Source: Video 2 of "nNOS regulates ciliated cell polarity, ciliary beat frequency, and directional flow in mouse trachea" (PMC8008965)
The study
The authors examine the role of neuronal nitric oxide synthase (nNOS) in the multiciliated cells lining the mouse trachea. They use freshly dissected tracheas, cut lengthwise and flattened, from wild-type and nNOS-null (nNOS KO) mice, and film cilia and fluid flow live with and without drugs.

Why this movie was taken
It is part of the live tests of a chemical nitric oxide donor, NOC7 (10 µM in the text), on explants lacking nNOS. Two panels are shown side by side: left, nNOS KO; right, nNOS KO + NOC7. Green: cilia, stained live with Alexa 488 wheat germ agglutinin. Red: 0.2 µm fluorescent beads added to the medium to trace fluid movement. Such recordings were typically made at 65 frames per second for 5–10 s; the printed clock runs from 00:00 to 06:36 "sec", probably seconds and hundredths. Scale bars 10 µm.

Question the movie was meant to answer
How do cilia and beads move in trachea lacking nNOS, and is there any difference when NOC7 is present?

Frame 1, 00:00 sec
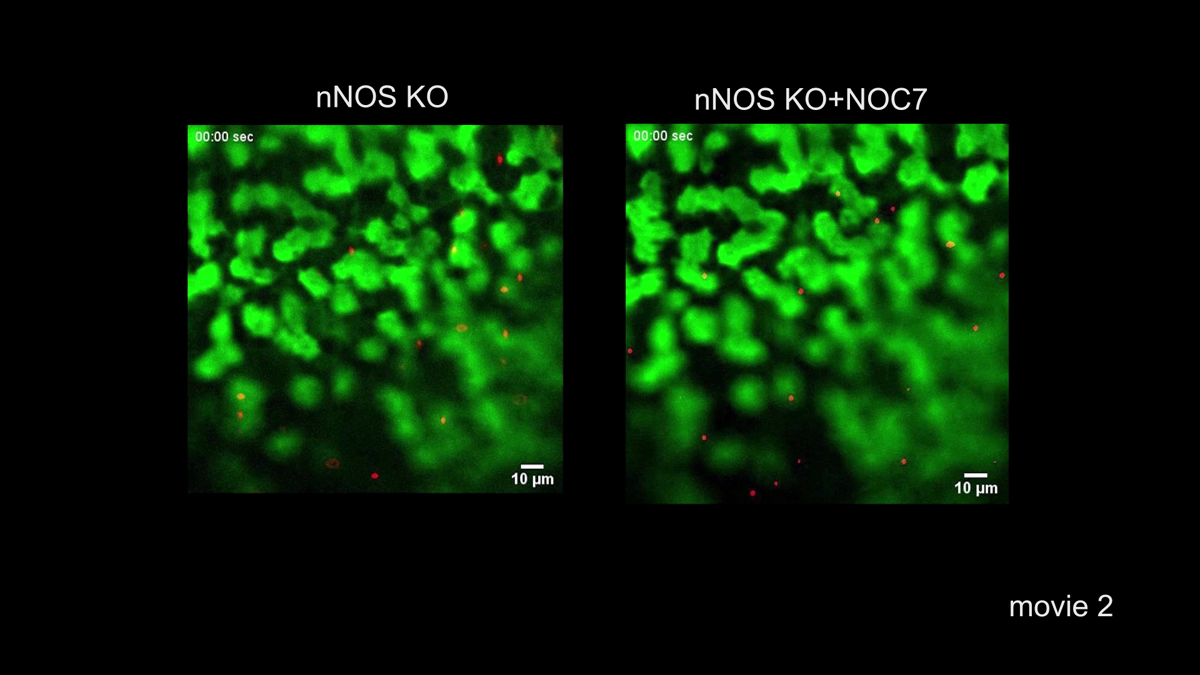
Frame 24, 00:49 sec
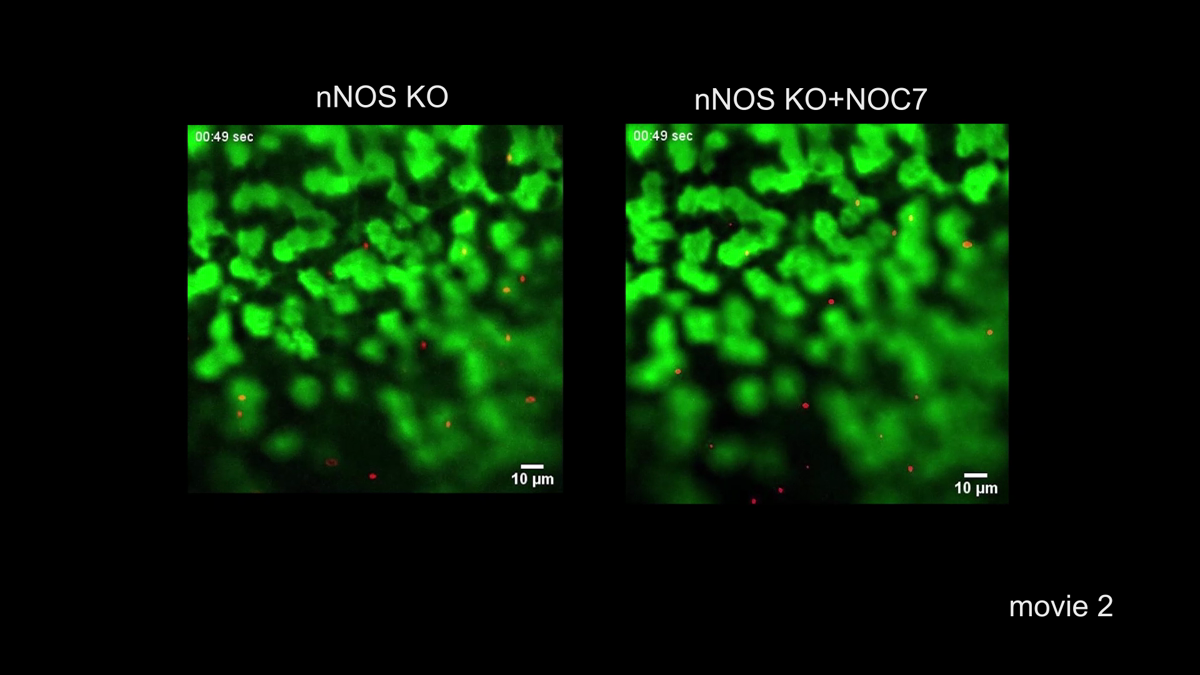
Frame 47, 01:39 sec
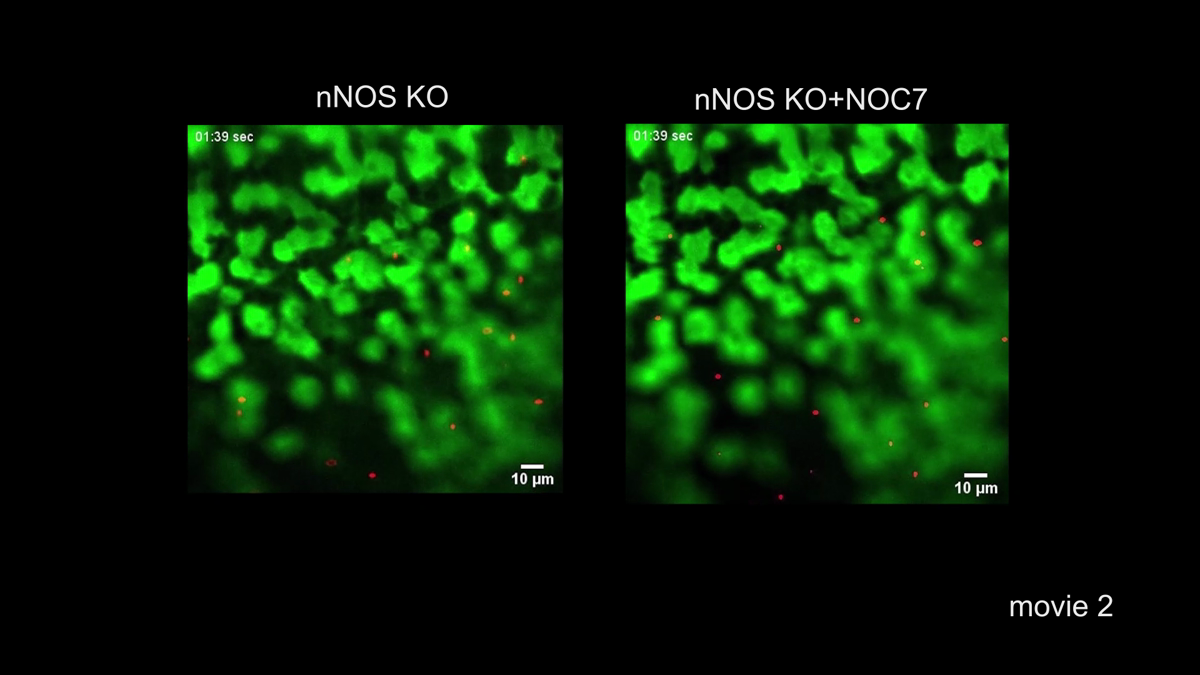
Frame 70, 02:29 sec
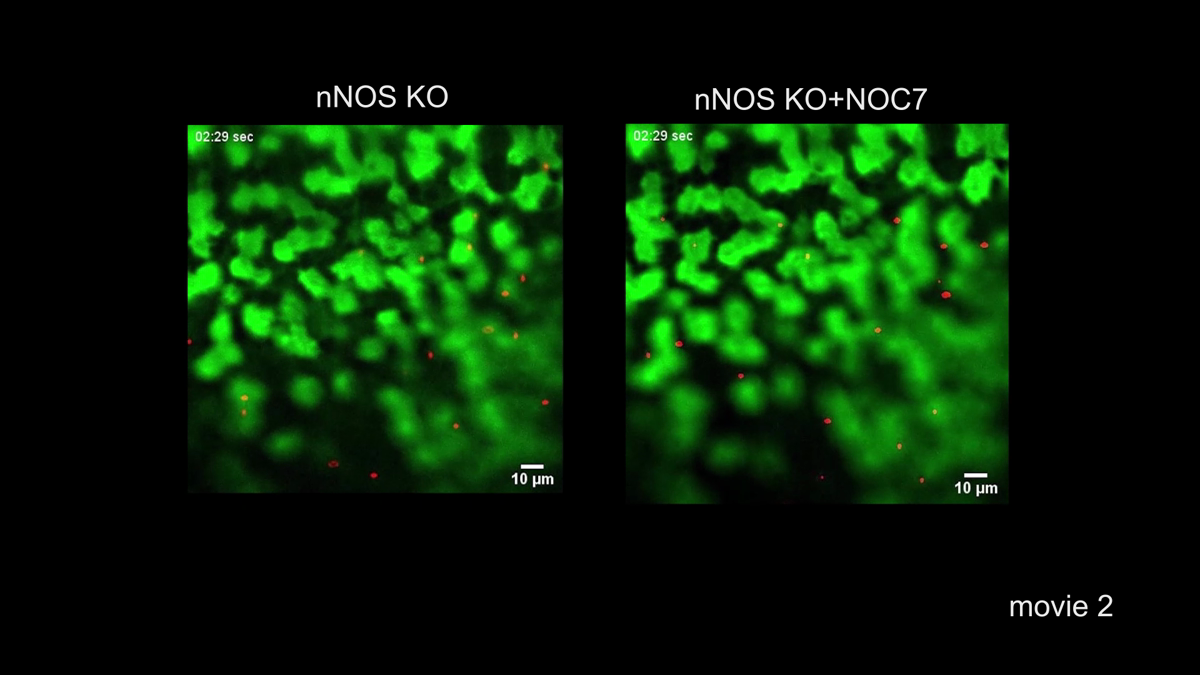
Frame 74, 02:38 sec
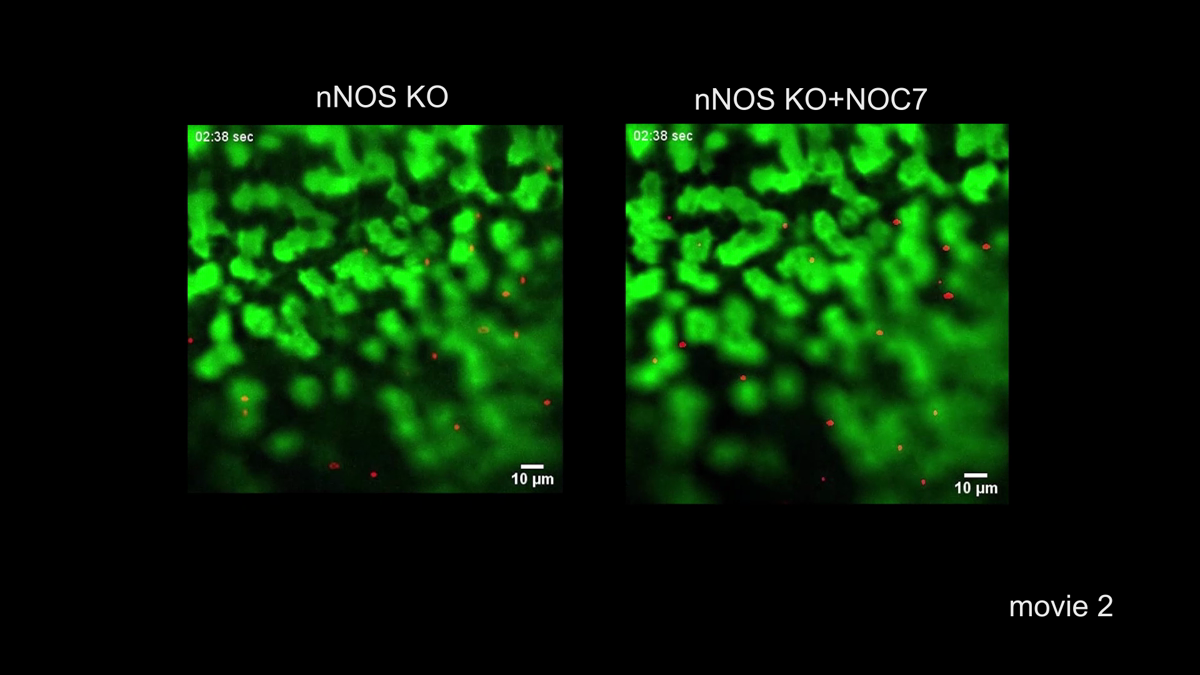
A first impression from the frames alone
Two untreated beads, about 60 frames apart, crawl, sprint and slow at the same places, suggesting a fixed local jet rather than intermittent beating. Seen in frames: one bead creeps beside the central tufts until about frame 37, runs roughly a dozen micrometres by about frame 53, then slows. A second bead reaches the same starting place around frames 53-58, creeps along the same stretch until about frame 100, sprints over the same segment by about frame 117, and then slows in the same region. Both paths skirt the large cluster. Earlier notes read this stop-and-go motion as intermittent coupling, uneven strokes or mucus drag. A repeated pattern by position but not by time points instead to a steady flow map set by the arrangement of cilia (inference). On this reading, some nNOS-null cilia pump well continuously in one narrow place. The deficit would then be partly one of spatial continuity, with NO joining isolated jets into a wider current. The basis is two beads tracked by eye on sampled frames.

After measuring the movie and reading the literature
Two beads repeat one path past cilia
In airway tissue lacking an enzyme that makes nitric oxide, two tracer beads took the same path about 60 frames apart and sped up and slowed at the same places, which suggests, from this one pair, a small fixed current there rather than cilia that switch on and off.

Cilia on airway cells push fluid, and tiny beads show where it goes. In the untreated nNOS-null panel most beads hardly move. Two pass along the same gap between small central tufts and a large bright cluster, and tracking confirms what the first reader described. The second follows 53-61 frames behind. Both creep, reach about 2 pixels (0.9 µm) per frame near x = 385-400, and slow beyond about 415. Their speeds agree by position (r = 0.90), not by time (r = 0.20), and steady drift with diffusion almost never gives this. This is one pair, the only one testable in that panel.

Several results limit it. The second bead had an earlier sprint, upstream, while the first was sprinting, and a third bead elsewhere was fast at the same time. Its later sprint had no partner, so shared bursts explain less than position does, but are not excluded. The first bead's creep includes surges and backward slips, so any current is steady only on average. The second bead's brightness follows its speed, which leaves height change open; the first bead's does not. No burst of tuft movement accompanies either sprint, which argues against cilia switching on and off. Tufts beside the fast stretch move more than elsewhere, at an ordinary frequency. Whether they drive the current, and in which direction they beat, was not tested.

Repeats are mixed. In wild type, three of three pairs match by place. In the NOC7 panel only one of five does. Neither of the other two untreated mutant movies gives a repeat. So a fixed flow map is neither special to the mutant nor shown to be general.

Both panels show the same cells. With NOC7 median sampled speed rises fourfold and becomes more even, without a faster peak, but one treated bead samples that peak and the two speed maps correlate weakly (r = 0.27). Frequency rises at the slow places and little at the sprint, while green fluctuation there falls. That NO joins separate jets is an idea this fits, not a result.

The paper mentions rare coordinated areas and shows isolated long tracks but, in what was read, no speed along a path. The same group later described local flow mosaics involving nNOS in brain ventricles, and a model gives confined flow at low ciliary density. The observation stands for one pair; a steady local current is its likeliest reading, at about 60%.

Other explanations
1. Shared bursts in time (about 15%). For: all three fast movers (A, B, L6) are fast in frames 34-58. Against: B's second sprint, frames 94-125, has no partner; slow beads show no common change; time-matched r = 0.20.

2. Both beads changing height in a sheared flow (about 15%; may add to the main account). For: B's brightness tracks speed; both brighten on entry; controlling brightness halves the match. Against: A does not track brightness and slows while bright. Not settled, as height was not recorded.

3. Intermittent beating of local tufts (about 5%). Against: no burst in green fluctuation at the sprints.

4. Mucus drag or tethering (about 3%). Against: nearly still beads show MSD growing roughly linearly, about 0.06 µm2 per frame, as for free or mildly hindered diffusion at 15-36 ms per frame. That interval is uncertain: the printed clock carries at 60, about 2.16 units per frame.

5. Perfusion, 5 µm/s in the paper. May add background drift and confuses the before/after comparison; cannot make a local peak.

6. Chance drift: rejected by simulation.

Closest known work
Nearest opened: PMC11870595 (passages; same group, brain ventricles). Same: local flows arise from clusters of locally coordinated multiciliated cells, and nNOS affects the clusters. Differs: other tissue; direction and trajectory, not speed repeated by successive beads.

PMC8008965 (opened, source): same movie; rare coordinated areas and isolated long tracks, no speed-by-place test.

PMC12779159 (opened passages; simulation): flow is confined at low ciliary density and merges at high density. Differs: varies density, not NO.

PMC9355487 (mouse airway ciliary heterogeneity): could not be opened; known only through its citation in PMC12779159.

Left as new: one bead pair repeating a speed profile in untreated nNOS-null trachea.

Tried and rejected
Stage drift, chance drift and bursts of local beating were rejected. A common speed change in all beads was not found, but the three fast movers share frames 34-58. An exceptional beat frequency beside the jet was looked for and not found. Pooled nearby-track correlations were replaced by pair-by-pair tests because points within a track are not independent; this removed the apparent general agreement in the NOC7 panel (pooled 0.76, pair mean 0.19). Neighbouring bins and image tiles are also not independent.

